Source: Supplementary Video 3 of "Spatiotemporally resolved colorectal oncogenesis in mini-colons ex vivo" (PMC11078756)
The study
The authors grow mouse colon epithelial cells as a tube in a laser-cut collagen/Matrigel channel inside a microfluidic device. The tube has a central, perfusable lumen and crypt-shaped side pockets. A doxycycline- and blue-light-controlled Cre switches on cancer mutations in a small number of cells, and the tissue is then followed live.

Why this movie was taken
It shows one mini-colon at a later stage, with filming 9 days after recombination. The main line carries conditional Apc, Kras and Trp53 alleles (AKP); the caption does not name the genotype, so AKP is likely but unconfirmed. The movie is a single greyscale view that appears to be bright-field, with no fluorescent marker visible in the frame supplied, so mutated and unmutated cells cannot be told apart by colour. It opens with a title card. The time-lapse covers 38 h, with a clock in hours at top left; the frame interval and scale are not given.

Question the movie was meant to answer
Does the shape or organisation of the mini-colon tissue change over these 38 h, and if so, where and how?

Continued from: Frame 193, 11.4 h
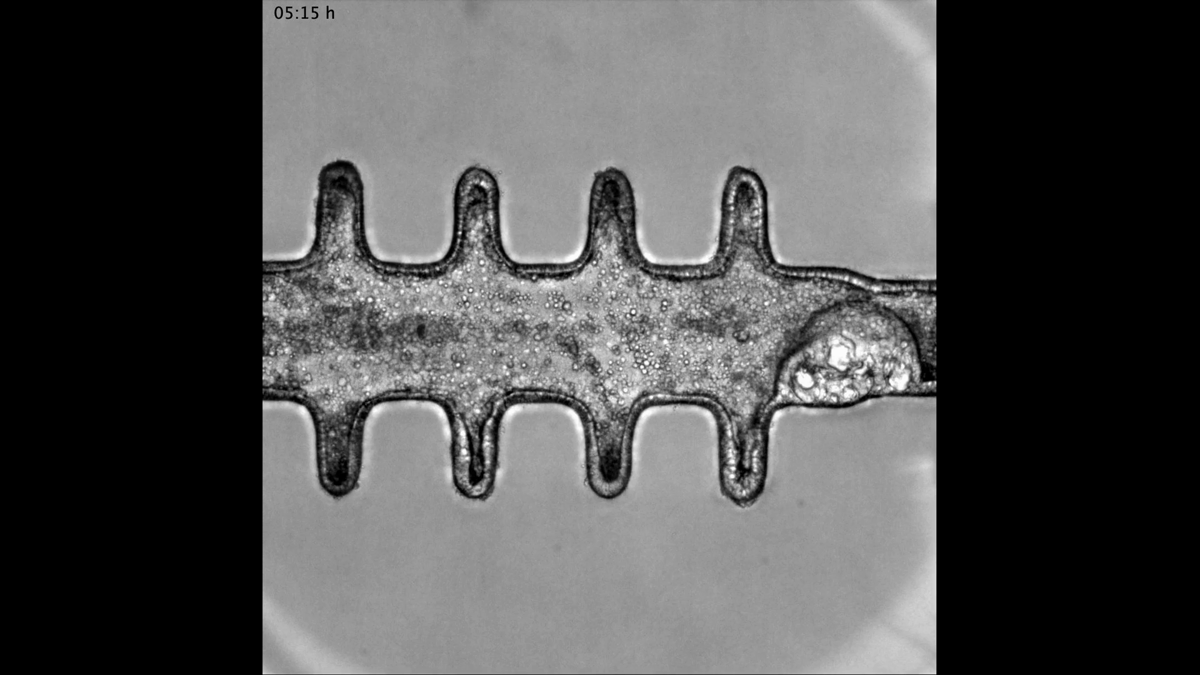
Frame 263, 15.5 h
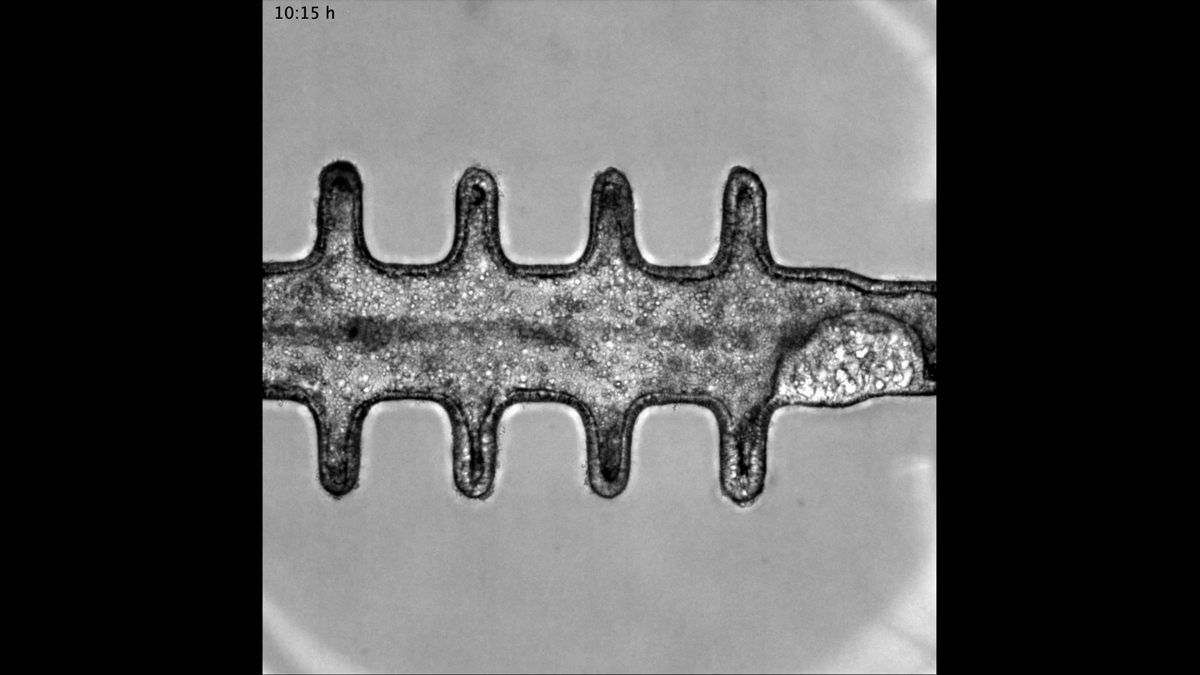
The dome abruptly deflates in part, which shows that much of its earlier rise was reversible swelling rather than lasting tissue growth. It stays high until about 06:15 on the film's clock, then loses about two-thirds of the height gained since 01:30 by 06:45, most of it within one 15-minute step. The gap to the opposite wall reopens, and the edge then recovers slightly by 07:45 and nearly holds.

The grey zone beneath the free edge shrinks as the edge drops, so an enclosed cavity probably leaked. Gut organoids driven to swell can likewise collapse (PMC5101536), although no tear is visible here and wall contraction could have helped expel the fluid. Afterwards bright compartments spread upward until they nearly fill the dome, and the largest is no longer distinct by 10:15, replaced by many smaller ones.

Luminal drift reverses. Clumps that had stalled slip back from about 05:00 and move away from the dome by half a crypt spacing by 10:15. The reversal begins before the drop, so the leak did not start it. The crypts keep thinning but hold their finger shape.

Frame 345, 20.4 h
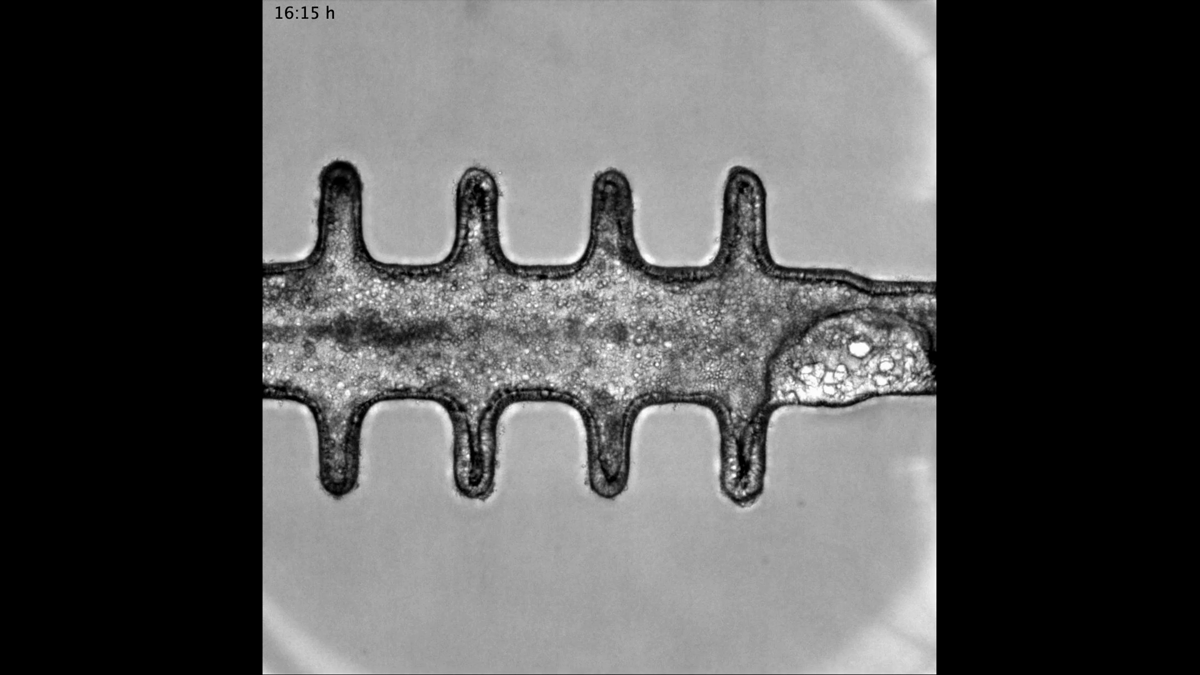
The dome spreads along the tube while its height hardly changes, and its interior separates again into two zones. Its outline stays similar until about 12:15, with compartments still filling most of it. By 13:15 these lie mainly nearer the base, with a greyer cap above, and by 15:15 one large round vacuole stands out among them. By 16:15 the attached base is roughly a tenth longer. Fluid is probably collecting in the cap again, as before the earlier collapse, while small cavities enlarge or fuse. Added cells could explain the slow widening, but division is not resolved.

Luminal drift away from the dome continues and speeds up: a dark clump moves from between the second and third crypt pairs to between the first and second. Material farther from the dome moves faster than material beside it. That is expected if the dome nearly blocks its end of the tube while fluid is added or squeezed out along the rest, by secretion or by the slowly closing walls. The crypts are now about a seventh thinner than at 01:30, but keep their form, and the gel-side wall holds.

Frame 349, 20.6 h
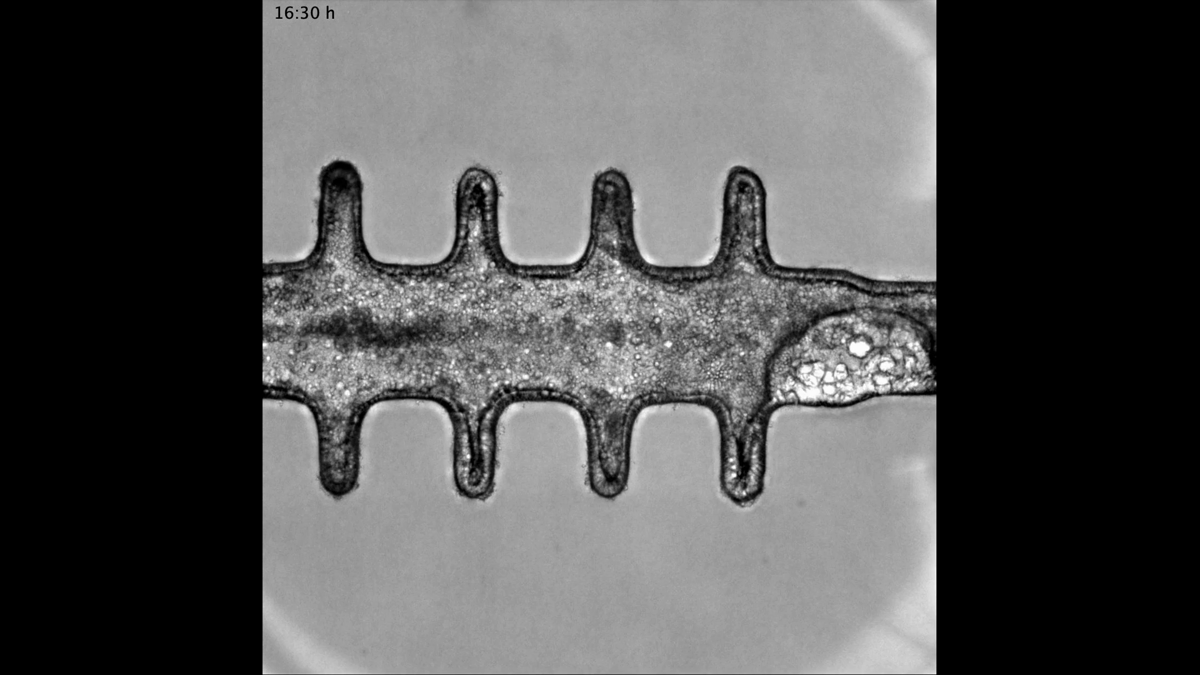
Loose material in the lumen keeps drifting away from the dome while the epithelium holds its shape, as the film's clock moves from 16:15 to 16:30. The long dark clump between the first and second crypt pairs, probably shed cells or debris, slides a little farther from the dome and looks slightly more compact. A smaller dark patch level with the third pair seems to shift the same way, so fluid is probably moving along a good length of the tube rather than stirring one clump locally.

The dome's free edge and attached base do not measurably move in these 15 minutes, so a current swelling step is not needed to explain this drift. Perfusion or a pressure difference between the tube's ends remains possible. Inside the dome, the largest vacuole persists with only a slight change of outline, which suggests a lasting fluid-filled cavity rather than a brief focus effect.

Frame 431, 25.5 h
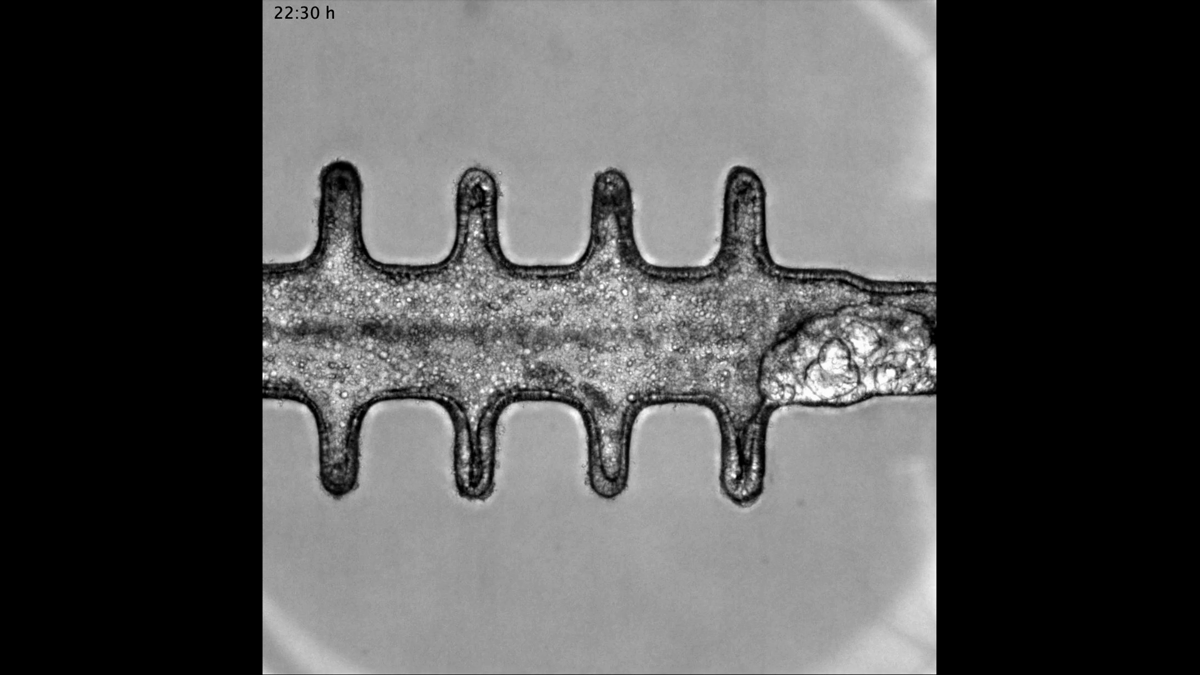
Cavities inside the dome enlarge and merge, with only a small dip in its height. Bright compartments crowd its base beneath the greyer cap until about 18:15 on the film's clock. A lobed cavity near the base then loses its outline by 18:30 as the free edge drops by a few percent, probably a second, smaller leak, and the edge regains this by 22:30. From 21:00 two neighbouring cavities press together and share one outline, and by 22:30 they form one large compartment with a notched border. They have probably fused; in pancreatic cancer organoids, small fluid-filled lumens likewise swell and fuse, and transient ones deflate (PMC11269295). The dome's front advances steadily to the lip of the last crypt, which fits added tissue or continued swelling.

Elsewhere, the third crypt on the dome's side clears: dark material inside it thins while clumps gather at its mouth from about 20:30, probably shed cells leaving for the lumen. The earlier midline clump drifts farther from the dome and disperses; a thin midline streak then forms, perhaps debris settling along the tube floor. The crypts keep thinning, with no visible invasion.

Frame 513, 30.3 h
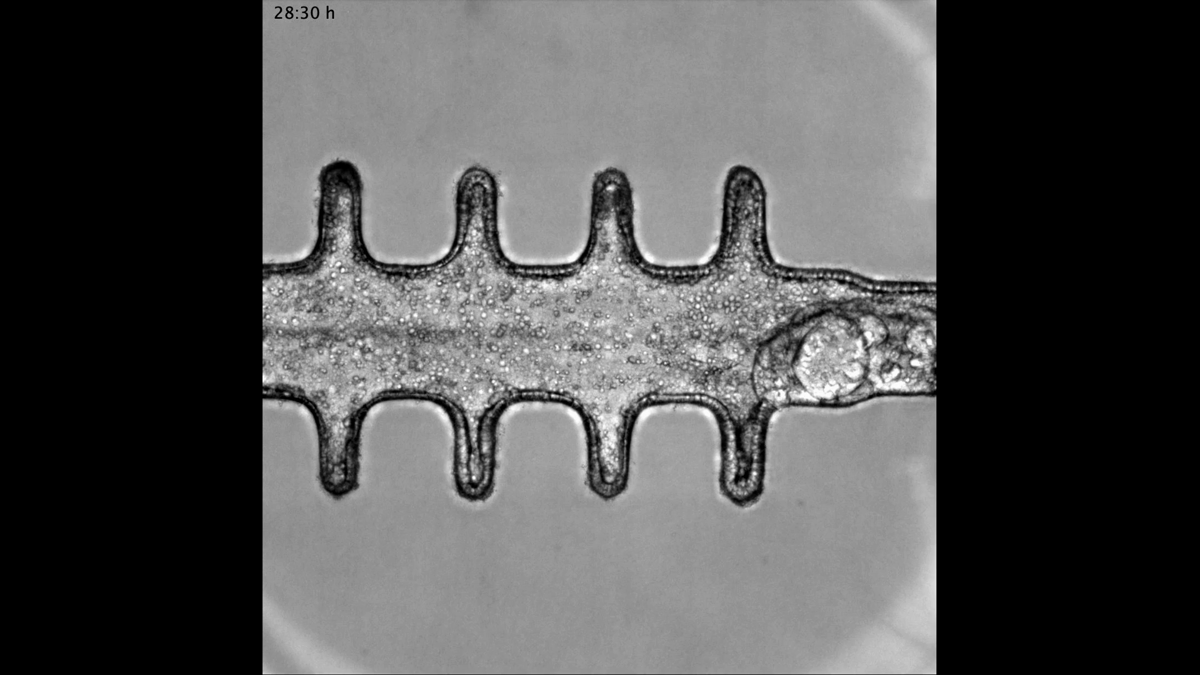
A pulse of pressure or flow passes through the lumen, clearing most loose material and briefly pushing the dome back. Until 27:45 on the film's clock, a dark clump from the mouth of the third crypt drifts slowly away from the dome. By 28:00 it has jumped more than a crypt spacing in the same direction, and by 28:15 it is gone. Over the same half hour the tube widens by 1-2% and most crypts by a few percent, while the dome's front retracts by roughly a tenth of its height. Raised luminal pressure explains all three, so this is probably a perfusion flush rather than a burst of shedding. The dome stays attached throughout, as tissue anchored in the wall should.

Before the flush, the notch in the dome's merged compartment disappears by about 23:30, and the compartment enlarges and rounds into a smooth vacuole by 26:00, probably tensed by fluid pressure. The dome's front moves past the lip of the fourth crypt on its side. The slow thinning of the crypts, partly reversed by the flush, was probably a loss of luminal pressure too.

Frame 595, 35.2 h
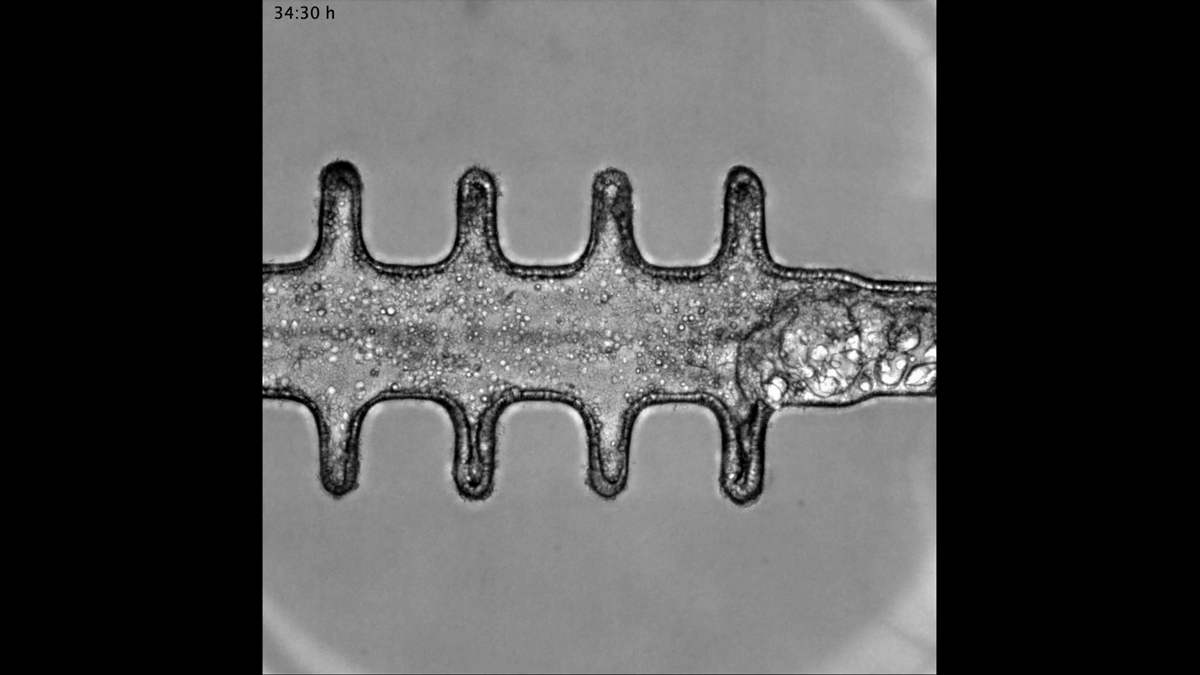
The dome's large vacuole becomes crowded inside but is not lost: the wall on its two sides can still be followed at 34:30. Bright inclusions already line its rim at 28:30 on the film's clock; from about 32:00 more appear across it, and by 34:30 they nearly fill it. Its wall may have folded inward, or cells and small cavities may have pushed in. Overlap from another depth could look similar, but the gradual filling argues against a brief focus shift. A separate bright cavity grows where the dome meets the fourth crypt.

The dome's front regains its lost ground by 30:00. At 30:45 a second, weaker pulse clears dark material near it, widens the tube slightly and pushes the front back a little. The front then advances again over the mouth of the fourth crypt, and the free edge nears the opposite wall. Recovery after each push makes added tissue more plausible, though swelling could contribute.

Many round bodies that stand out in the cleared lumen stay in place for hours, so they are probably attached to the lining or part of it. Dark material in the second crypt opposite the dome suggests continued shedding. No gel invasion is visible.

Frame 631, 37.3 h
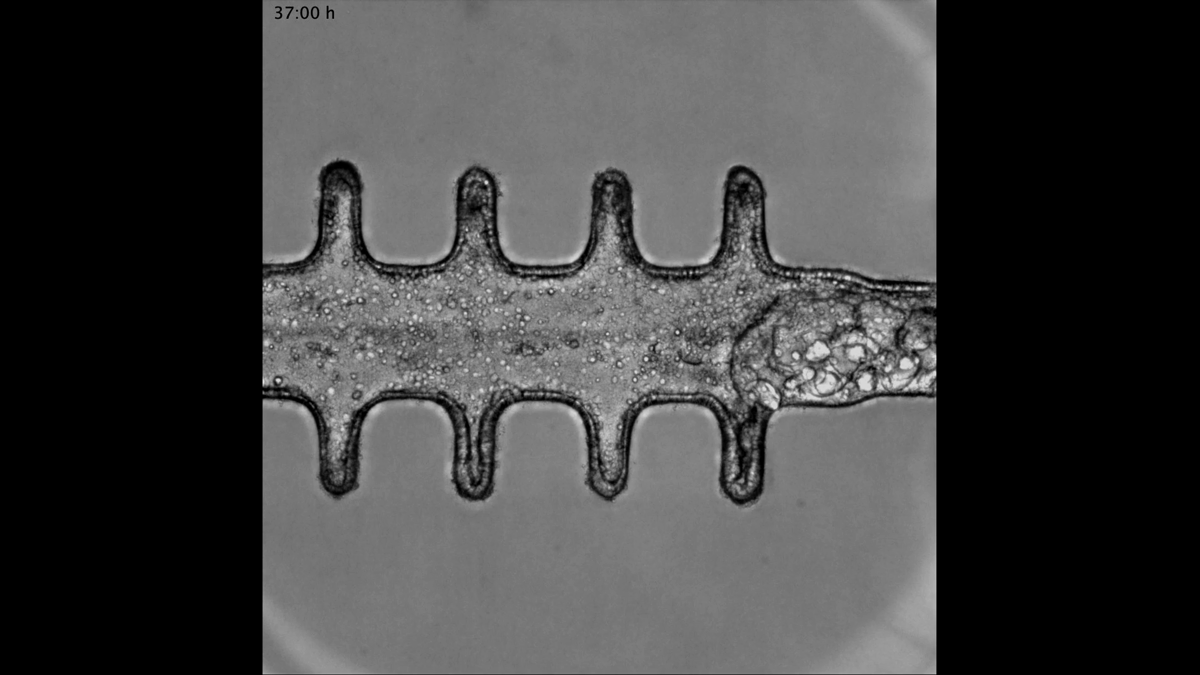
The former large vacuole is now being subdivided, while the dome neither deflates nor stops advancing. At 34:30 on the film's clock, irregular bright compartments fill much of it. By about 36:15 these give way to several smaller, distinct vacuoles near the base, which persist to 37:00, with a greyer, grainy region above them. The old vacuole's side walls still flank this area, so the grainy region lies at least partly inside that cavity, probably as cells or debris rather than solid tissue. The elongated compartments farther along the tube become smaller and rounder. Fluid is probably being redistributed among many small lumens, although overlap in depth prevents tracing each one.

The dome's front creeps slightly farther over the mouth of the fourth crypt beside it. Advance without renewed ballooning favours added tissue, probably a cystic tumour, but does not exclude swelling or prove that the cells are mutant.

Dark clumps gather again along the lumen, probably from continued shedding. The crypts stay narrow and the gel-side wall shows no breach, so the remodelling remains local and inward.

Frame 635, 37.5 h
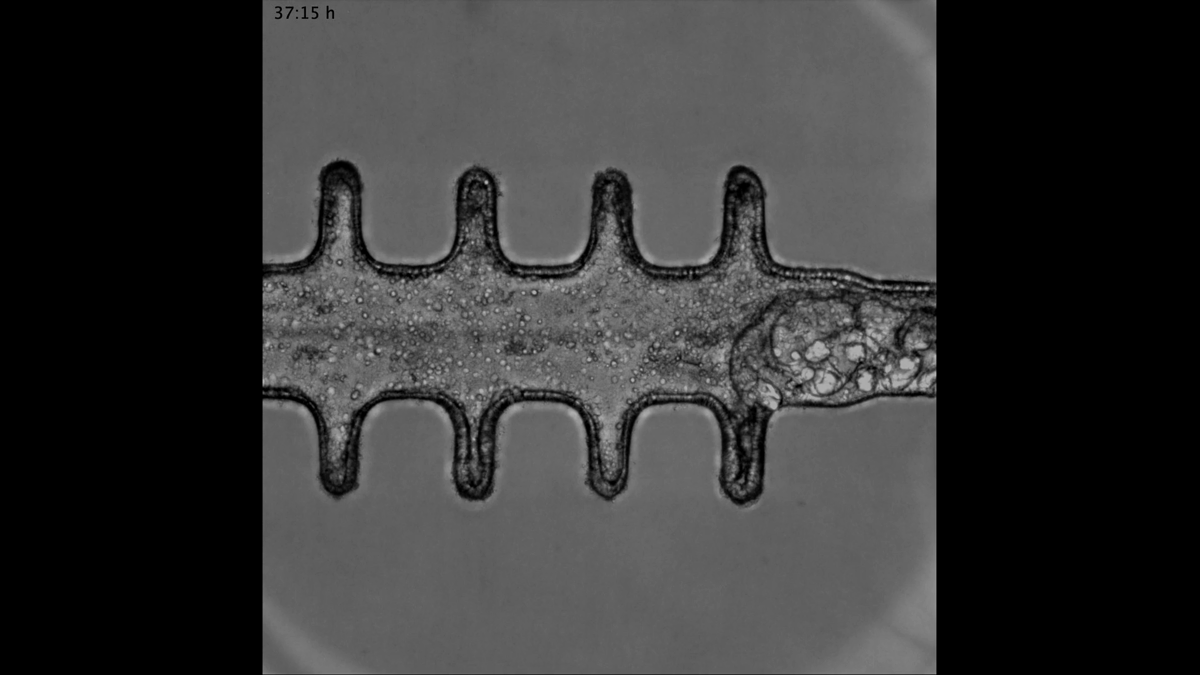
The dome holds its size and its front stays over the mouth of the fourth crypt as the film's clock moves from 37:00 to 37:15, but its internal partitions look clearer. A smooth, curved border encloses the grey, grainy region above the vacuoles, set back from the dome's outer edge by a rim of tissue. It lies where the wall of the former large vacuole could be followed, so it is probably that wall, still lining a cavity now partly filled with cells or debris. Slight inflation could have tensed the border, but a small focus shift could also sharpen it, and a single step cannot separate the two. The bright vacuoles keep their arrangement, so no collapse or fusion is visible.

In the lumen, the dark clumps near the first pair and between the second and third pairs shift slightly away from the dome, consistent with slow fluid transport. The crypts and gel-side wall hold. The overall dimming is the film's fade-out, not a tissue response.

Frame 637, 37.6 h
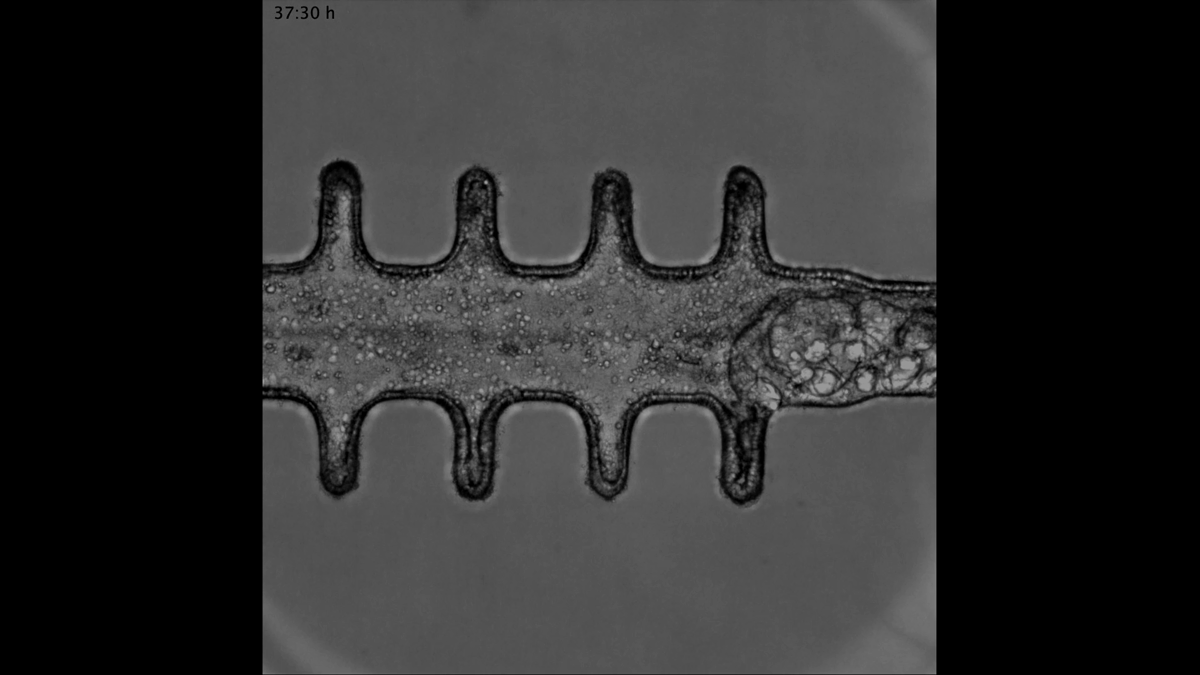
The epithelium and the dome hold their shape as the film's clock moves from 37:15 to 37:30, while loose material in the lumen keeps drifting away from the dome. The dome's front stays over the mouth of the fourth crypt, and its vacuoles keep their arrangement. The curved border around its grainy region also persists, which modestly favours a real internal partition, probably a lined cavity, over a momentary focus effect. Slow growth could not be detected in 15 minutes.

The dark clump near the first crypt pair, probably shed cells, moves farther than the one between the second and third pairs and becomes more compact. The drift is therefore uneven, perhaps because fluid moves less freely near the dome, or because the clumps lie at different depths. With the dome unchanged in size, displacement by swelling is not needed to explain it. The crypts stay narrow, and no breach into the gel is visible.

